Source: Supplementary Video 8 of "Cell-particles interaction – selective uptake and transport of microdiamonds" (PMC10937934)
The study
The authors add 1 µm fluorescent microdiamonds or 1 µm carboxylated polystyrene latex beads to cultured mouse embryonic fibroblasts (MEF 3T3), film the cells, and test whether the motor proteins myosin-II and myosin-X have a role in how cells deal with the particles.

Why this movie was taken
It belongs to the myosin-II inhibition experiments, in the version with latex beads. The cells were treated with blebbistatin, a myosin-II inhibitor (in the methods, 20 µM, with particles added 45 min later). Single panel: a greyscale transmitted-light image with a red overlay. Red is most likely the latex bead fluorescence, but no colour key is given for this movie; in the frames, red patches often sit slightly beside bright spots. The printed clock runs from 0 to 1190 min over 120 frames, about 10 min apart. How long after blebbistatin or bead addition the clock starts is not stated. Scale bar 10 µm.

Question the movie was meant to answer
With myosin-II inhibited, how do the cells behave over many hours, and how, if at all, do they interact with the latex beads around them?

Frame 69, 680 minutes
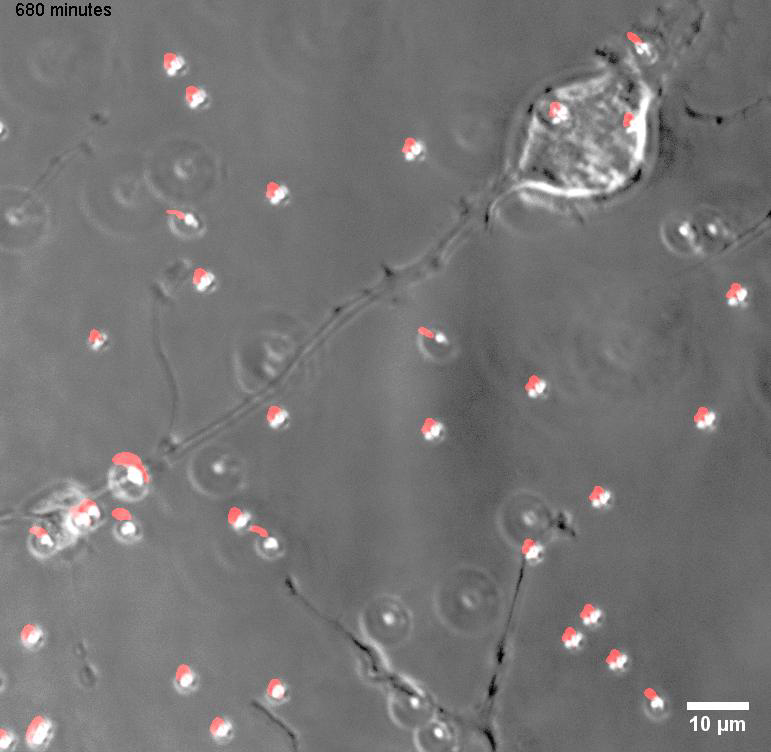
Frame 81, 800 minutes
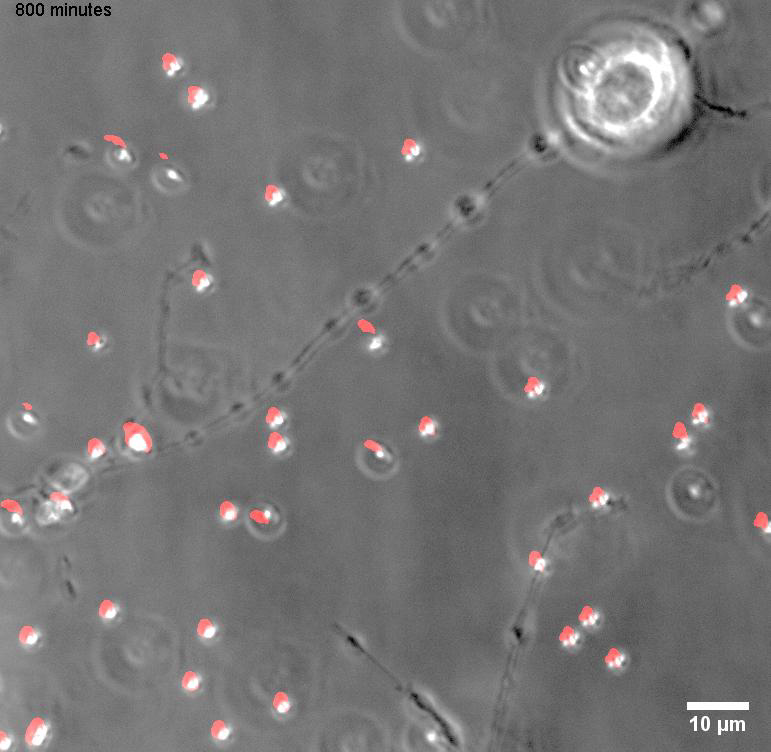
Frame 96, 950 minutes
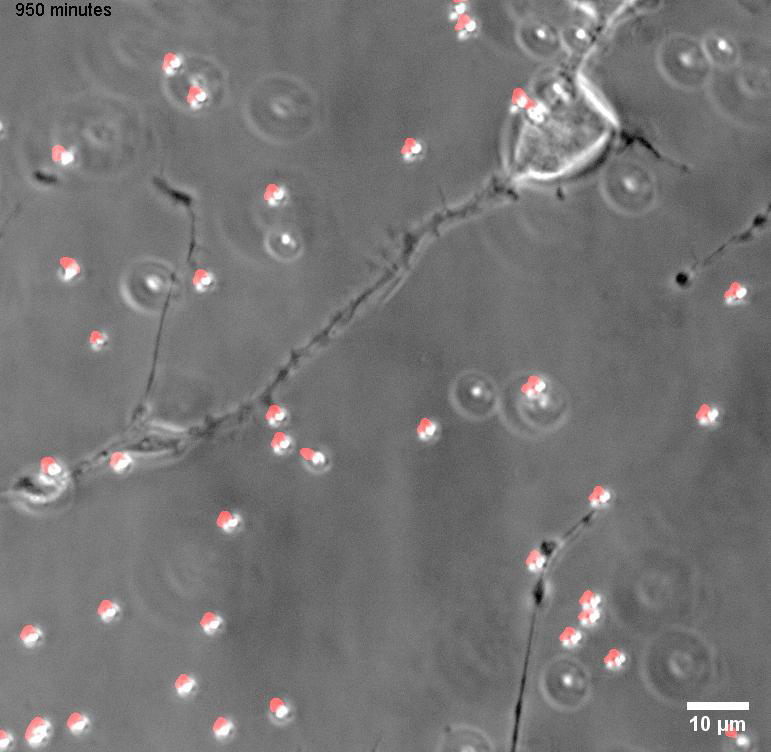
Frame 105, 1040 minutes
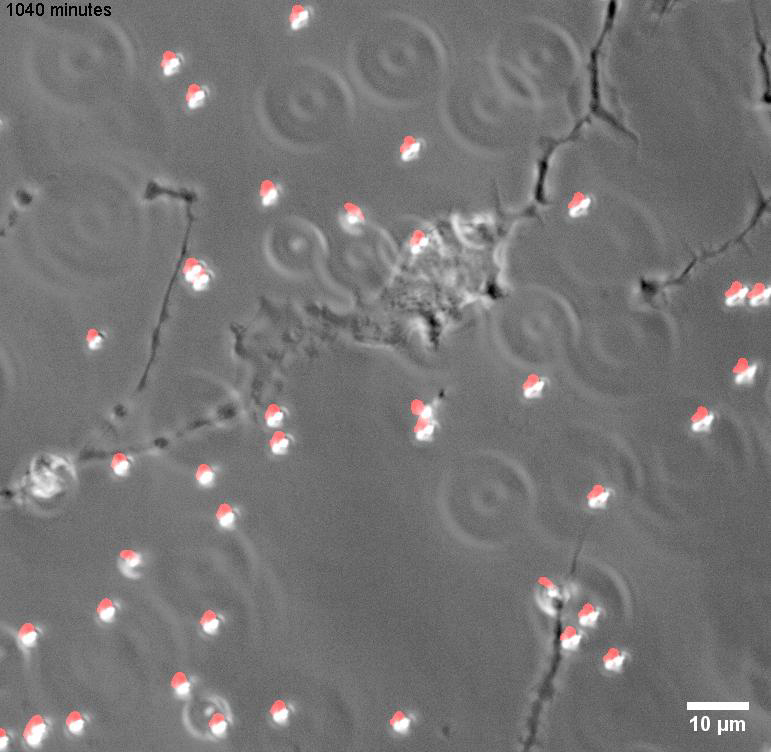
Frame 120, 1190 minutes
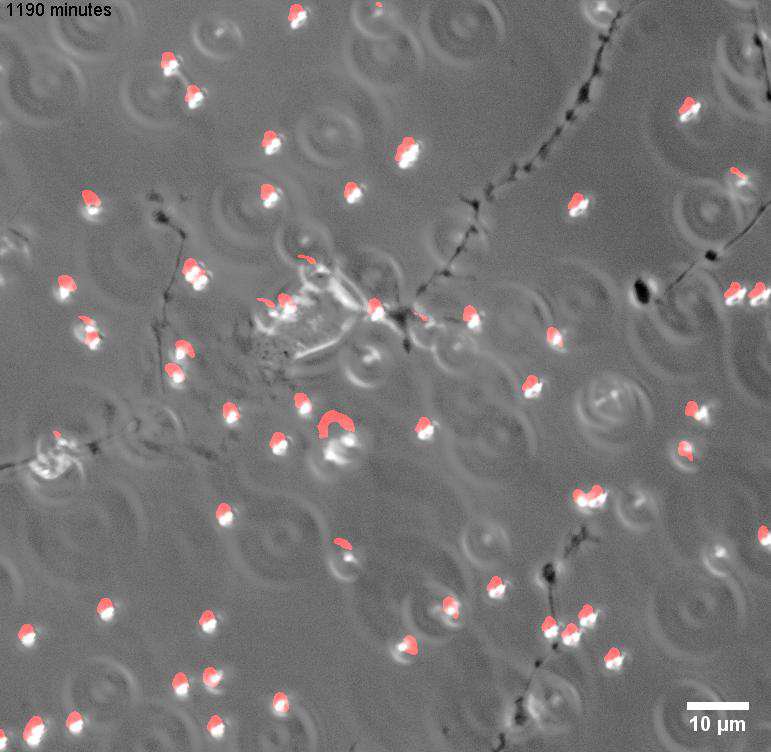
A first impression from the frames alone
A lens-shaped swelling travels about 25 µm along the inherited tail toward the daughter. Seen in frames: a smooth, phase-lucent oval lies beside the junction mass from about 780 to 910 min. By 950 min a similar lens sits on the tail beyond the side-branch point, at 980 it is slightly farther on, and by 1020 it is close to the daughter's advancing sheet. It is no longer distinct at 1040, when the sheet arrives. The fastest step is about 13 µm in 40 min. Inference: a packet of cytoplasm or membrane may be returning along the tail, drained from the collapsed neighbour process or the distal tail. This would add to the notes' view of the tail as a track, because the tail would also carry material. Other readings are an actin-driven protrusive wave, a local split in the tail seen edge-on, or two unrelated swellings.

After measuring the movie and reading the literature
A swelling slides along a blebbistatin-treated fibroblast's tail
In one fibroblast tail filmed with myosin-II blocked, a lens-shaped swelling leaves a bead-laden junction and slides slowly along the tail until the advancing edge of a daughter cell meets it; the same paper already describes such moving swellings in treated cells.

When myosin-II is blocked, fibroblasts fail to pull in their rear and trail long thin tails. This movie follows one such tail after its cell has divided. The tail runs from a junction with the left neighbour, loaded with latex beads, up to the lower daughter.

What cannot be tested comes first. Without a membrane, cytosol or actin label, nobody can say from this movie whether material moves or only a shape, or which cell owns it. It is one event on one tail.

The moving swelling itself is real. Before it appears, a thick branch hanging from the junction shortens and collapses into the junction mass at about 600-660 min. A smooth oval is then seen beside the mass from about 780 min, its front creeping forward. Between 940 and 950 min it clears the junction bead and the side branch. For the next 80 min it is a closed lens with a dark core. Its front advances at 0.21 µm/min while its rear stays put; then the rear lets go and follows, and the lens shortens from 18 to 14 µm. The centre moves about 25 µm in all. Stuck beads do not move and drift is negligible. A flank score in the lens exceeds 18 of 18 control frames in each of 8 frames, 960-1030 min, but only 15 of 18 at 950 min, and it used hand-read positions. One 10-min interval hides how the oval became the lens. It vanishes at 1040 min as the daughter's sheet arrives, leaving knots on the tail; delivery into the cell is not shown.

The best reading is a packet of cytoplasm or membrane sliding along the tail. Video 6 shows two swellings moving toward the cell at about 0.2-0.3 µm/min; in Video 5 one lens creeps and another barely moves. An actin wave is the main rival: neuronal waves run at 2-3 µm/min and mainly outward, but blebbistatin slows them. A travelling gap between two strands is not excluded.

The kind of event is already in the source paper. It states that blebbistatin-treated cells form vesicle-like swellings that can move along tails, with or without particles, sometimes entering the cell. This event is not described; the figure of this cell stops at 8 h. Fig. 4 was read as text only.

What is added is modest: a speed, a stretch-then-release pattern, no visible bead of its own, and a start at a contact between two cells. Video 9 is the same field and seems to show another swelling reaching the junction from the neighbour's side. Cell-to-cell transfer is worth a labelled experiment, and no more than that.

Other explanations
1. Actin-driven protrusive wave (growth-cone-like), about 0.13. For: a moving local widening; in neurons 20 µM blebbistatin makes such waves longer and thinner, without lamellipodia, and slower (PMC5741660), so the smooth outline here does not rule it out. Against: neuronal waves move at 2-3 µm/min before drug, about ten times faster, and mostly away from the cell body. Untested without an actin label.

2. Two strands of the tail splitting open and the gap travelling, about 0.1. For: the tail looks double-railed in f84-92 and the lens has two flanks. Against: a dark core between the flanks (f97-103), a closed outline and a compact moving rear. Not excluded without a label.

3. Two unrelated swellings, about 0.06. For: the f95-96 jump. Against: the front tip is already creeping past the bead in f90-95, and the first oval vanishes as the second appears. Even if true, the f96-104 movement stands.

4. Artefact of focus, drift, a floating bead ring or repeated frames, about 0.01: excluded by fixed beads, drift of 0.5 px or less, and nine consecutive frames.

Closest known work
Nearest: PMC10937934 (source; opened by keyword passages, supplement and three figure pages): same cells, drug, tails and moving swellings, with and without particles. Left as new: one more event, in the latex-bead experiment, with a speed, a stretch-then-release pattern, no visible bead of its own and a start at a two-cell junction.

PMC5741660 (opened by passages): actin waves in hippocampal neurites, including blebbistatin. Same: a local widening travels along a thin process with myosin-II inhibited. Differs: neurons, mainly away from the cell body, 2-3 µm/min.

PMC4805541 (not opened, abstract opening only): actin waves widen the neurite shaft and direct microtubule transport.

PMC6334941 (not opened, abstract opening only): theory of solid bodies moving in membrane tubes.

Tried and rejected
A global threshold on the flank score failed because stuck beads set the background; it was replaced by same-segment controls, which separate f97-104 but not f96. Counting Video 9 as an independent repeat was rejected after registration showed it is the same field. The first reader's 'fastest step 13 µm in 40 min' is not a good summary: the largest step is the 10-min release at f95-96, after which the front is steady at 0.21 µm/min. Brightness as volume was rejected because contrast shifts at f97-98. Linking the lens to the large red bead cluster was rejected: that cluster moves up the tail separately, reaches about 44 µm by f89-90 and is gone at f91. Literature searches on blebbistatin tails returned nothing closer.

